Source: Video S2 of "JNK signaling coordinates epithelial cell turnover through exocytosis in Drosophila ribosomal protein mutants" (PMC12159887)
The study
The authors use Drosophila larvae heterozygous for a ribosomal protein gene (Minute/+ animals, here RpS3/+) and examine JNK signalling, secretion, cell death and cell proliferation in the developing wing pouch, the oval region of the wing disc that becomes the adult wing blade.

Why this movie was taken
It follows calcium in living mutant tissue; companion movies show wild type and RpS3/+ with the JNK inhibitor Puckered. A wing disc from a wandering third-instar RpS3/+ larva was dissected and cultured in medium with low-melting agarose. Wing pouch cells express the calcium reporter GCaMP6m, brighter when calcium rises, apparently shown in pseudocolour as in the related figure (blue low, towards green and warmer colours higher; no colour key in the frames). Single panel, confocal. Images were taken every 10 s; the methods give 20 min of imaging, but the file has 279 frames, so the real duration is uncertain. No clock or scale bar is visible in the frames supplied.

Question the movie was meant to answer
What calcium activity, if any, occurs in the RpS3/+ wing pouch, where, and how long does it last?

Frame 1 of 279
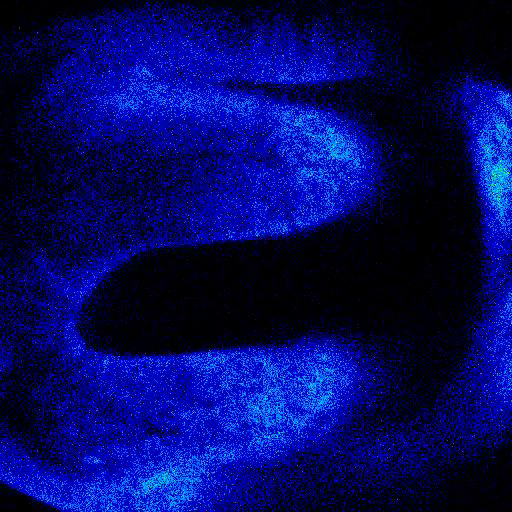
The tissue is the wing pouch of an RpS3/+ larva, a folded, single-layered epithelium of tall, tightly packed columnar cells that will form the adult wing blade. Losing one copy of a ribosomal protein gene is known from other work to cause proteotoxic stress and JNK signalling (PMC8675655, PMC5526992), with scattered cell death. A pouch cell normally keeps cytosolic calcium low by pumping it into the ER and out across the plasma membrane. In other wing disc studies, signals acting through phospholipase C make IP3, which opens ER channels, and gap junctions can pass the rise to neighbours, giving anything from single-cell spikes to tissue-wide waves (PMC8601605). The movie asks whether the mutant tissue does this spontaneously, bearing in mind that dissection and culture can also provoke calcium activity (PMC4980486).

At this moment the epithelium appears mostly quiet. GCaMP6m is low across the labelled folds, with no sharp front; only a faint, cell-sized spot in the upper fold stands out locally. Broad, moderately brighter patches lie near the rounded ends of the two lobes, along the lower margin and in the neighbouring strip. These could be mildly raised calcium, but uneven reporter expression or tissue depth would look the same in one frame. The dark space between the lobes is probably a gap or unlabelled tissue, so its darkness says nothing about calcium.

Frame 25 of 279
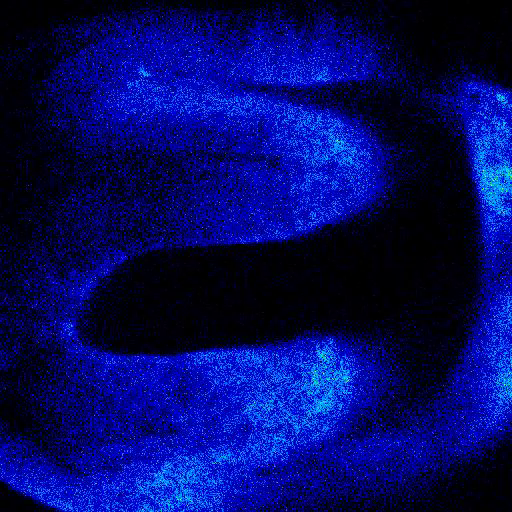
The epithelium stays near its resting calcium level over about 4 min (at 10 s per frame), broken by a few sharp local rises and no wave. The strongest is a cell-sized spot on the curved edge of the gap: GCaMP6m is at baseline at frame 14, intense at 15, and decays over about 70-80 s with a second, smaller rise around 18-20. So abrupt an onset, followed by slow decline, fits fast ER release and then re-pumping. Another spot farther along this edge lights at 22 and fades over about a minute.

In the upper fold, an elongated patch rises at frame 19, peaks at 20 and is gone by 22, a rise of about 30 s in one cell or a few. A small spot nearby has been present since frame 1 and flickers without disappearing; it might be a repeatedly firing cell or a stressed or dying one, which GCaMP alone cannot separate.

At the tip of the lower lobe, beside the gap, a small cluster brightens moderately at frames 12-19 and subsides. The broad patches mostly keep their places, but the lower part of the neighbouring strip slowly gains signal, as if tissue is moving into focus.

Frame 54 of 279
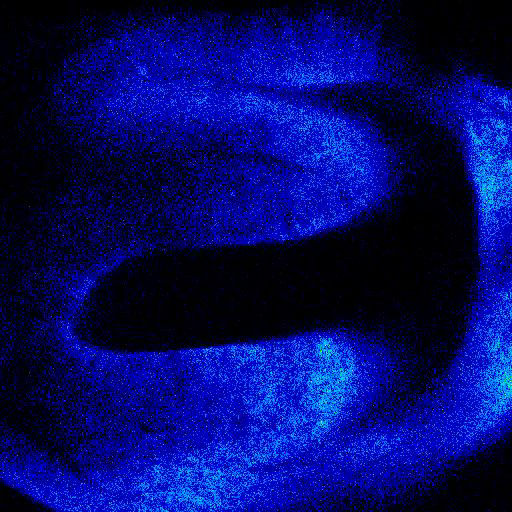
The most sustained calcium activity so far comes from one cell or a tight cluster at the tip of the lower lobe, beside the gap, the site already mildly active around frames 12-19. GCaMP6m climbs again from about frame 27, is highest at 31-35, and then returns in smaller peaks near 39-40, 45 and 52 before settling by about 55. The episode lasts about 4.5 min at 10 s per frame, with peaks roughly a minute apart. Adjacent tissue and the lobe outline change little over each peak, so a focus shift is an unlikely cause.

Repeated release from the ER, each time partly pumped back, would probably explain this better than one release. No front leaves the cluster, so neighbours beyond it do not visibly relay the signal; junctional coupling may be weak, or the signal too small to trigger them.

On the gap's curved edge, the stretch that fired at frame 15 rises again at about 45-52, suggesting a cell or small group that fires repeatedly. A patch along the lower margin lights briefly around 46-48. The upper-fold spot fades and returns near 49-52, which fits intermittent firing better than steady overload.

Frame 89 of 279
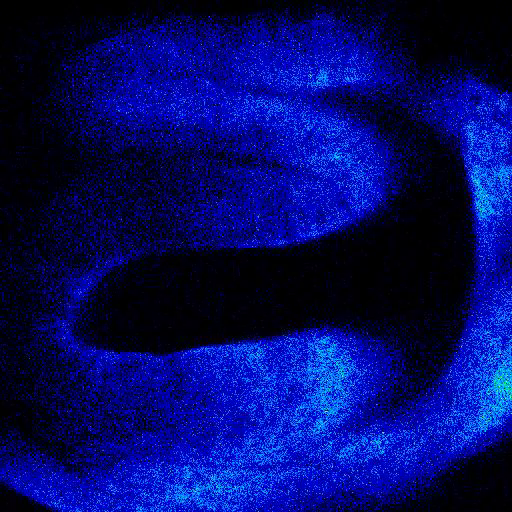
The mutant epithelium remains in the same sparse state for about another 6 min (at 10 s per frame): small, local calcium rises and no wave. The clearest are very brief. A spot at the top of the upper lobe lights at frame 61 and is nearly gone at 62. One on the lower lobe's rim, facing the strip below, is bright at 66-67 and fades by 69. In the uppermost fold, a thin streak appears only at frame 71 and a cell-sized patch on the lower margin only at 89. The streak could be one tall columnar cell filling with calcium along its length, seen side-on. Rises of 10-30 s in separate places fit independent ER releases, each quickly pumped back.

The earlier spot in the upper fold is now faint or lost, and the cluster at the lower lobe's tip stays only slightly above its surroundings, without new peaks.

The neighbouring strip's lower stretch keeps brightening over minutes, while the rounded ends of both lobes reach slightly farther into the dark space. Such slow, broad change together with moving outlines fits tissue shifting through focus better than a calcium rise.

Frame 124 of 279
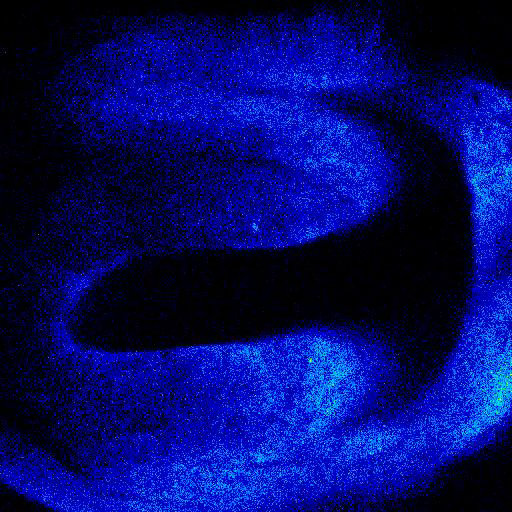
One cell, or a few side by side, in the uppermost fold produces the largest calcium transient so far. GCaMP6m appears at frame 105 in the part of the column away from the fold's lower margin, fills the column to that margin by 106, holds at 107, fades at 108 and is gone by 109: about 40 s at 10 s per frame. Calcium therefore seems to start toward one end of a tall columnar cell, seen side-on, and reach the other within about 10 s. The column is wider at both ends than in the middle. It lies close to the patch seen at frame 89, but is probably a different cell.

Fast ER release followed by pumping would probably explain this. Most flanking cells stay dim in every frame; only a faint patch beside the far end brightens at 106-107, so at most an immediate neighbour joins in and nothing travels onward.

A patch in the strip below the lower lobe flashes at frame 95. A tiny spot in the upper lobe near the gap appears at about 112, weakens and returns by 124, suggesting repeated spiking. The strip's lower stretch is brightest around 105 and then starts to dim, as expected of drifting focus.

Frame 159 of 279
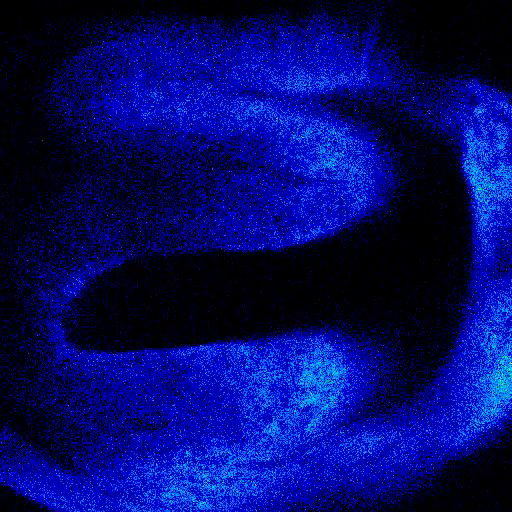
The mutant epithelium keeps firing brief calcium rises in separate cells. On the curved edge of the gap, a cell-sized patch of GCaMP6m lights at frames 129-130 and is fading by 131, so it lasts about 20-30 s at 10 s per frame. It lies on the stretch that fired at 15 and 45-52, allowing for the edge's slow displacement, so this place seems prone to repeated release. Labelled cells beside it stay dim.

The tiny spot in the upper lobe is brightest around frames 125-131, weakens by 134 and is gone by 137. Intermittent signal and then recovery fits release and re-pumping, although a dying fragment leaving the focal plane could look the same. At the lower lobe's tip, a point smaller than the earlier active cluster glows on and off around 130-144.

In the uppermost fold, a small patch and short column brighten at 136-137, farther toward the fold's end. Single flashes follow at the top of the neighbouring strip (134), where the lower lobe meets the strip below (147-148) and within that strip (150-151). Frames 155-158 show no clear new rise, a lull too short to mean a change of state when activity is this sparse.

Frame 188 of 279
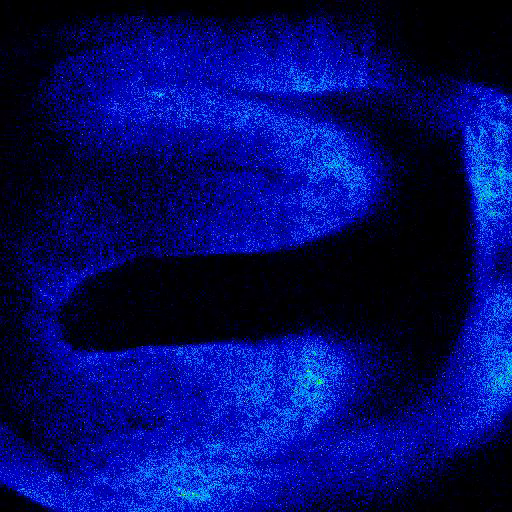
The mutant pouch continues its scattered activity, still through isolated cells and with no wave over roughly 5 min at 10 s per frame. The sharpest signal is a tiny, intense GCaMP6m spot where the lower lobe meets the strip below it, the place that flashed at 147-148. It appears at frame 172-173, peaks at about 176-177, dips at 181-182, peaks again near 185 and is gone by 188, about 2.5 min in all. Its surroundings stay level, so one cell, or part of one, probably releases calcium twice without relay. Its fixed place and double peak make a bright fragment drifting through focus less likely.

In the upper fold, the spot seen from the first frames has regained strength by about frame 164, at nearly its old place, and holds until about 184. A cell that falls silent and resumes at the same site after minutes fits repeated firing. By 188 it has dimmed while a second site nearby lights briefly, probably another cell.

A patch along the uppermost fold's lower margin lights at 163-164, and a point at the lower lobe's tip flashes at 161-162. At 188, a small bright point stands out within the lower lobe's broad patch, suggesting local signalling over its steady brightness.

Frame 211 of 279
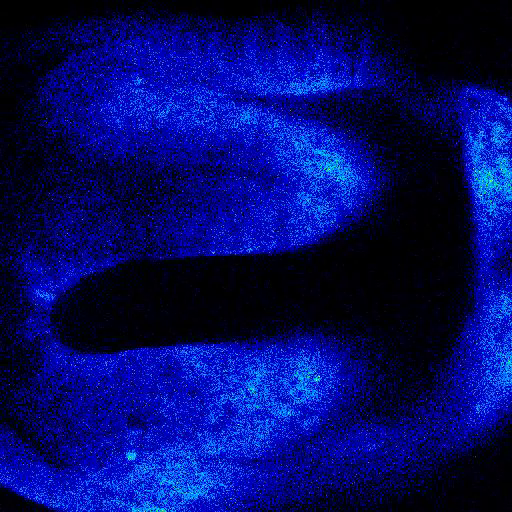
The mutant epithelium now produces its largest calcium event. In the uppermost fold, GCaMP6m rises faintly at frame 194, away from the lower margin, fills a broad column at 195, narrows at 196 and leaves only a trace at 197: about 40 s at 10 s per frame. The lit region is nearly twice as wide as the column at 107, so several cells side by side probably fire almost together. That is a brief local sharing of the signal, but it stops there: cells farther along the fold stay dim. In other wing disc work, bursts of about 44 s that spread only one or two cell diameters appear when IP3 receptors are knocked down (PMC4980486).

The most intense spike follows at 200-201, in one cell beside the lower lobe's persistent point, and is over by 202. That point remains from about 186 to 211, so sustained or repeated calcium is likelier there. Where the lower lobe meets the strip below, one site flashes at 205 and again at 211, suggesting repeated firing about a minute apart.

At the gap's closed end, a small group brightens gradually from about 192-196 and is still raised at 211. Slow calcium entry or release could do this, but the gap's edge also moves, so changing focus may contribute.

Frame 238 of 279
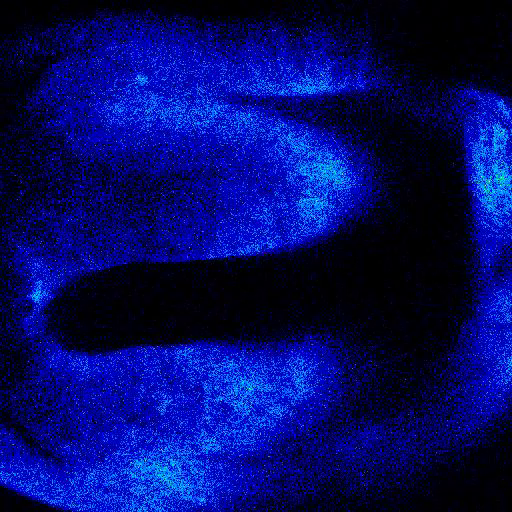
The mutant epithelium still signals through separate cells, and again no wave follows. The sharpest rise is along the lower margin, below the broad bright patch, where an elongated cell-sized spot of GCaMP6m is intense at frames 234-235 and at baseline on either side: about 20 s at 10 s per frame. Another spot, on the outer edge of the upper lobe, flares at 233 and fades by 236. A broad patch nearer this lobe's rounded end brightens slightly at 234, but the change is close to the noise, so it is weak evidence for relay. Rapid ER release and re-pumping in single cells would fit both spikes. Where the lower lobe meets the strip below, a different site flashes at 223-224.

The small group at the gap's closed end keeps climbing through the interval and concentrates into a narrower spot by 234-238. The gap's edge keeps moving, but the signal stays beside it and strengthens locally, which favours a slow, sustained calcium rise over focus change alone.

The spike seen at 211 is over by 213. The lower lobe's persistent point disappears after about 223, as this lobe dims overall, so focus loss could explain it. The long-lived spot in the upper fold returns and is clearer by 232-238, suggesting repeated signalling in one cell.

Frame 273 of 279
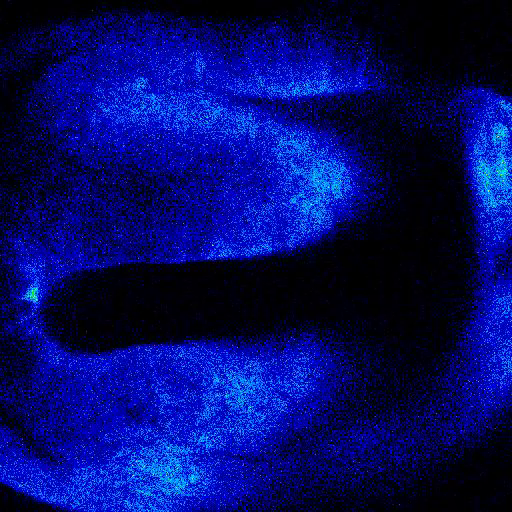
The cells at the gap's closed end now hold the longest unbroken calcium rise of the movie, while most of the epithelium still gives brief, separate signals. GCaMP6m there keeps increasing until about frame 251, concentrates in a compact spot of one or a few cells, and then stays on a high plateau through 273. Counting from about frame 196, that is nearly 13 min at 10 s per frame, far longer than the spikes elsewhere.

A single ER release followed by re-pumping would not easily last this long. Continued calcium entry, repeated release or failing pumps in a stressed or dying cell are likelier, although tissue compaction could contribute. Nearby tissue shows no spreading rise, so even a sustained source does not visibly trigger a wave.

In the upper fold, the spot that has come and gone since the start is now at its strongest, around 261, and still present at 273. Its return to one place over the whole recording suggests a cell that fires repeatedly rather than a transient fragment. A short streak nearby flashes at 260-262, fades, and glows again from about 268 to 273, probably repeated spiking in one tall cell. A brief spike at the junction below the lower lobe occurs at 242.

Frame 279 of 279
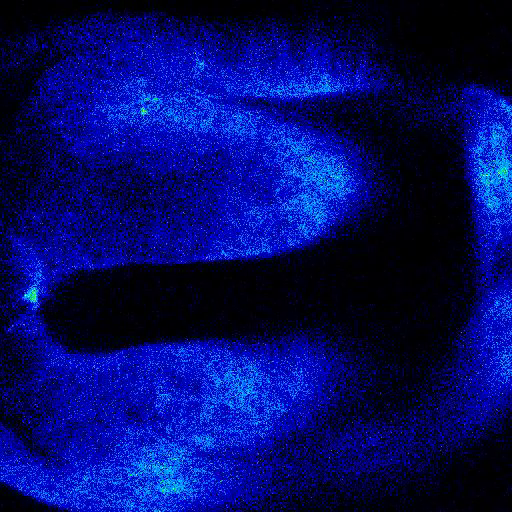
The mutant epithelium ends the movie as it has behaved throughout, with local calcium rises and no wave. The cells at the gap's closed end keep GCaMP6m high in the same compact spot for this last minute (at 10 s per frame), with no recovery and no spread. Their rise has thus lasted nearly 14 min and outlasts the recording, which still favours continued entry, repeated release or impaired pumping over a single ER release.

In the upper fold, two small sites just below the long-lived spot light together at frame 274, joined by a thin streak that lingers faintly at 275. The site nearer the long-lived spot shows little at 276-277, glows weakly at 278 and brightens at 279, when a stronger point also appears beneath it. The other had already flashed at 269, 50 s before 274. This suggests a small cluster of cells, or parts of cells, each releasing ER calcium repeatedly, although drifting bright fragments could look similar. The long-lived spot itself weakens at 278-279.

The paired flashes could reflect shared signalling between near neighbours, but nothing travels beyond them. Whether the RpS3 mutation causes this activity needs the wild-type movie.

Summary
Wing pouch cells normally keep cytosolic calcium low. A rise probably follows IP3-triggered ER release or entry from outside, and pumps then restore rest. The RpS3/+ pouch stays mostly near rest, with scattered rises in single cells or small groups and no wave: about five clear rises per 10 min, most lasting only 20-40 s at 10 s per frame (about 46 min in all). Landmarks are a spot on the gap's edge at frame 15 (2 min), a tall column at 105-108 (17.5 min), a broader, multi-cell column at 194-197 (32 min), the most intense spike in the lower lobe at 200-201 (33 min) and a lower-margin spike at 234-235 (39 min). Some sites fire repeatedly: the lower lobe's tip for about 4.5 min (27-55), the gap's edge (15, 45-52, 129-130), and an upper-fold spot that comes and goes throughout. Cells at the gap's closed end rise from about 196, plateau by 251 and stay high to the end. The broad bright zones change slowly with the outlines: the strip's lower stretch brightens until about 105, then falls below its start, and the lower lobe ends dimmer than it began, which favours tissue moving through focus. If the recording lasted 20 min, all durations are less than half as long.

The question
The movie answers this partly. The RpS3/+ pouch shows sparse, local, mostly brief calcium activity in the upper folds, on the gap's edge, in both lobes, where the lower lobe meets the strip below and along the lower margin. Nearly all rises recover; one small group stays raised for nearly 14 min. Consecutive frames show spread no farther than adjacent cells. The single wild-type disc also shows local flashes at a similar rate (about five per 10 min), several of them larger, and the single Puckered disc shows about twice as many. Reporter brightness and the plane of view differ between these discs, and one disc each cannot establish an effect of RpS3 or JNK. In other work, discs in Schneider's medium without fly extract show just such confined spikes, while extract is needed for waves (PMC5317010). Duration stays uncertain without a clock, and focus shifts obscure weak signals.

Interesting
1. The gap's closed end extends into the tissue, fastest around frames 140-225, and the sustained calcium rise begins beside it during this period. Stretch might drive calcium entry, the cells may be dying, or drifting focus may shift the gap's outline. In a companion RpS3/+ disc with the dead-cell dye SYTOX, steadily bright GCaMP spots mostly coincide with the dye, which fits dying cells, although signal crossover could contribute. The cause here remains speculative. Test: 3D imaging with a membrane marker, SYTOX and a caspase reporter, plus Piezo knockdown.

2. Strong rises stay local, but not always in one cell: the event at 195 is nearly twice as wide as the column at 107. Both start away from the fold's lower margin and reach it within about 10 s. Brief bursts reaching one or two cell diameters are known when IP3 receptors are knocked down (PMC4980486), so too little IP3 signalling could stop spread without closed gap junctions. I am confident that no wave is visible, but not about coupling. Test: uncage IP3 in one cell, follow dye transfer, and add fly extract, comparing wild type with RpS3/+.

3. Why do some sites fire again and again? In a published model, a few "initiator" cells with high phospholipase C activity start calcium signals (PMC8601605), and the upper-fold spot or the gap's edge could contain such cells. Confidence is low, since a stressed cell could flicker too. Test: longer, faster imaging with a calcium-insensitive red marker, with phospholipase C or IP3 receptor knockdown.

